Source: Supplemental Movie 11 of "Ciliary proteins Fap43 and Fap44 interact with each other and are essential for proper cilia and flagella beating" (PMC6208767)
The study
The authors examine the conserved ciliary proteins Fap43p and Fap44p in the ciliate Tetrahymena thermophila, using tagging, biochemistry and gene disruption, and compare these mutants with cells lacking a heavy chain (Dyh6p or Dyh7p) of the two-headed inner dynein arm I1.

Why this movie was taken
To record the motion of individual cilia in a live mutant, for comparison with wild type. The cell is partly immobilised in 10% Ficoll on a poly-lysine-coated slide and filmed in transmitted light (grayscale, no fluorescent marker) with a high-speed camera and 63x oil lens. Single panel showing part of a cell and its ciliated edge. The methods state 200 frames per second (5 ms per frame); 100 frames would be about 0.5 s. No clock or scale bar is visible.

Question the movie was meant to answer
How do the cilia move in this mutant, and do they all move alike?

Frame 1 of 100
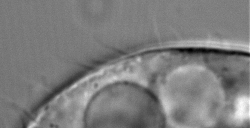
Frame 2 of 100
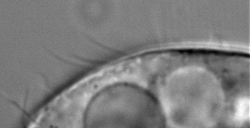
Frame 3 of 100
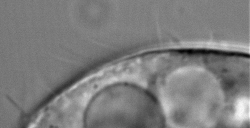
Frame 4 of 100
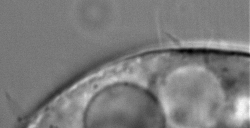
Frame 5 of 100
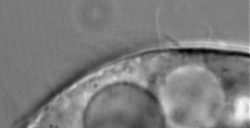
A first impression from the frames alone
The net fluid step per beat seems to shrink because the backflow grows. Seen, estimated by eye from the sheets: the particle swings flankward and back once per flank beat. Its flankward excursion stays roughly constant, but its return grows from under half of the forward step in the first beats to about three quarters or more in the last ones, so net advance per beat falls to about half or less. The cilia keep the same period meanwhile. Inference: the averaged ratio of 1.6 hides a trend. The particle may be entering a zone where flow is more reversible, such as nearer the focal plane or past the active group, or the recovery stroke may be moving more fluid, or the phase relation with the slower lower-flank cilia may be modulating the pumping. The last idea predicts recovery of the net step after about 55 to 60 frames, longer than this trend can test.

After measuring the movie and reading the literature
A drifting speck's forward step shrinks each beat
One speck drifting past one Tetrahymena mutant cell is pushed forward and pulled back on every ciliary beat, and its gain per beat in the image plane falls to about half or less over half a second while it also moves through the depth of the picture; the likely but untested reason is that it crosses into a different part of the flow, not that pumping weakens.

Limits first: this is one particle beside one cell in one movie, and none of five other movies opened has a trackable particle. The tests that would settle the cause, many tracers, calibrated depth and a wild-type control, cannot be run.

Seen: the particle swings towards the lower-left flank and back once per flank beat. Over six complete pairs the return-to-forward ratio along x is 0.33, 0.42, 0.68, 0.73, 0.70, 0.75, and net advance is 8.3, 8.6, 5.2, 4.8, 5.7, 3.4 px. The ratio rises on two of three axes (rho 0.94, p 0.005) but not significantly along the flank tangent (p 0.33); net advance falls on all three (p 0.04-0.07). The change is mainly one jump between beats 2 and 3, with no established trend afterwards, and the forward swing varies from 12.5 to 18.7 px. The first reader's numbers are thus broadly right, the picture of steady growth less so. Cell drift and focus change are excluded.

Also seen: the defocus halo is flat for two beats, 24.1 and 24.4 px, then shrinks to 14.3 px, so the particle moves along the optical axis; it also travels about 43 px along the flank. Its in-plane loops flatten and the last one reverses. The in-focus flank cilia keep a 13.1-13.2 frame period, and beat-to-beat similarity shows no trend.

Inferred: a passive particle crosses a three-dimensional periodic flow whose reversibility and drift direction depend on place. Against this reading: the ring shrinks fastest after the jump, not at it; turning out of plane cannot explain returns growing from 4 to 13 px; with a depth scale of 1 px per ring pixel the net step still falls; and early-late shoulder similarity is a little low (0.46 versus 0.54-0.59). A small change of beat is therefore not excluded.

The lower-flank cilia do beat more slowly, at 16.0 frames (above all 200 surrogates). Phase slip would then restore the net step after 73-75 frames; it stays at 3.6-4.2 px, which counts against it, although the flank-tangent ratio declines late.

The source paper reports altered, unequal strokes but no flow measurement in what I read. Tracer oscillation plus position-dependent drift is known, nearest in PMC3304323. What remains new is one set of beat-by-beat ratios. No effect of the mutation on flow can be claimed.

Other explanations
(1) Recovery stroke or waveform changes within 0.5 s, about 10%. For: returns grow two- to threefold; early-late shoulder similarity slightly lower (0.46 versus 0.54-0.59); first-beat image RMS slightly higher (2.72 versus 2.49-2.61). Against: no trend in beat-by-beat similarity, stable period. Only cilia in focus are seen; others around the cell could have changed.
(2) Phase slip against slower lower-flank cilia, about 10%. For: the slower rhythm there is real, 16.0 frames, stronger than all 200 block-shuffled surrogates (0.087 versus 99th percentile 0.074). Slip cycle by arithmetic is 73-75 frames, not the 55-60 first stated. Against: one slip cycle after beats 1-2 the net step is 3.6-4.2 px, not 8-9 px. The flank-tangent ratio does decline after beat 4 (0.70, 0.61, 0.56), which leans its way, and drift of the particle may mask recovery; one cycle cannot settle it.
(3) Tracking or focus artefact, about 4%. Against: settings agree, cell stays sharp and still.
(4) Self-propelled particle, about 1%. Against: it swings at the flank-beat period.

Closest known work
Nearest: PMC3304323 (opened by passages): tracer near one artificial cilium makes cycles at the beat period plus a net translation that bends around the cilium and depends on distance. Same: oscillation plus position-dependent drift. Differs: artificial cilium, motion within each cycle averaged away. PMC5510810 (opened by passages): theory for beads above cilia in a Newtonian fluid, oscillatory and steady parts with different height profiles; there the oscillation matters only very near the edge, unlike here. PMC5510807 (opened by passages): bead speed versus height above airway cilia; no return/forward ratio in passages read. PMC12517402 (opened by passages): 3D tip path of Tetrahymena cilia from attached beads; makes out-of-plane flow plausible, but no free tracer. Left as new: only the beat-by-beat return/forward ratios of one tracer beside one Tetrahymena mutant cell. Not opened: PMC6197291, PMC8531007, PMC12779159.

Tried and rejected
Focus or stage drift and duplicate frames (rejected). Choice of tracking setting (trend survives). Choice of axis (net fall survives on 3 of 3 axes; rising ratio significant on 2 of 3). Gradual trend after the jump (not established, n = 4). Beat change (no trend detected, limited sensitivity). Phase slip (predicted recovery not seen, a check, but only one cycle). Controls in other movies (no tracers). Could not be run: depth calibration, separating time from position, wild-type tracer.

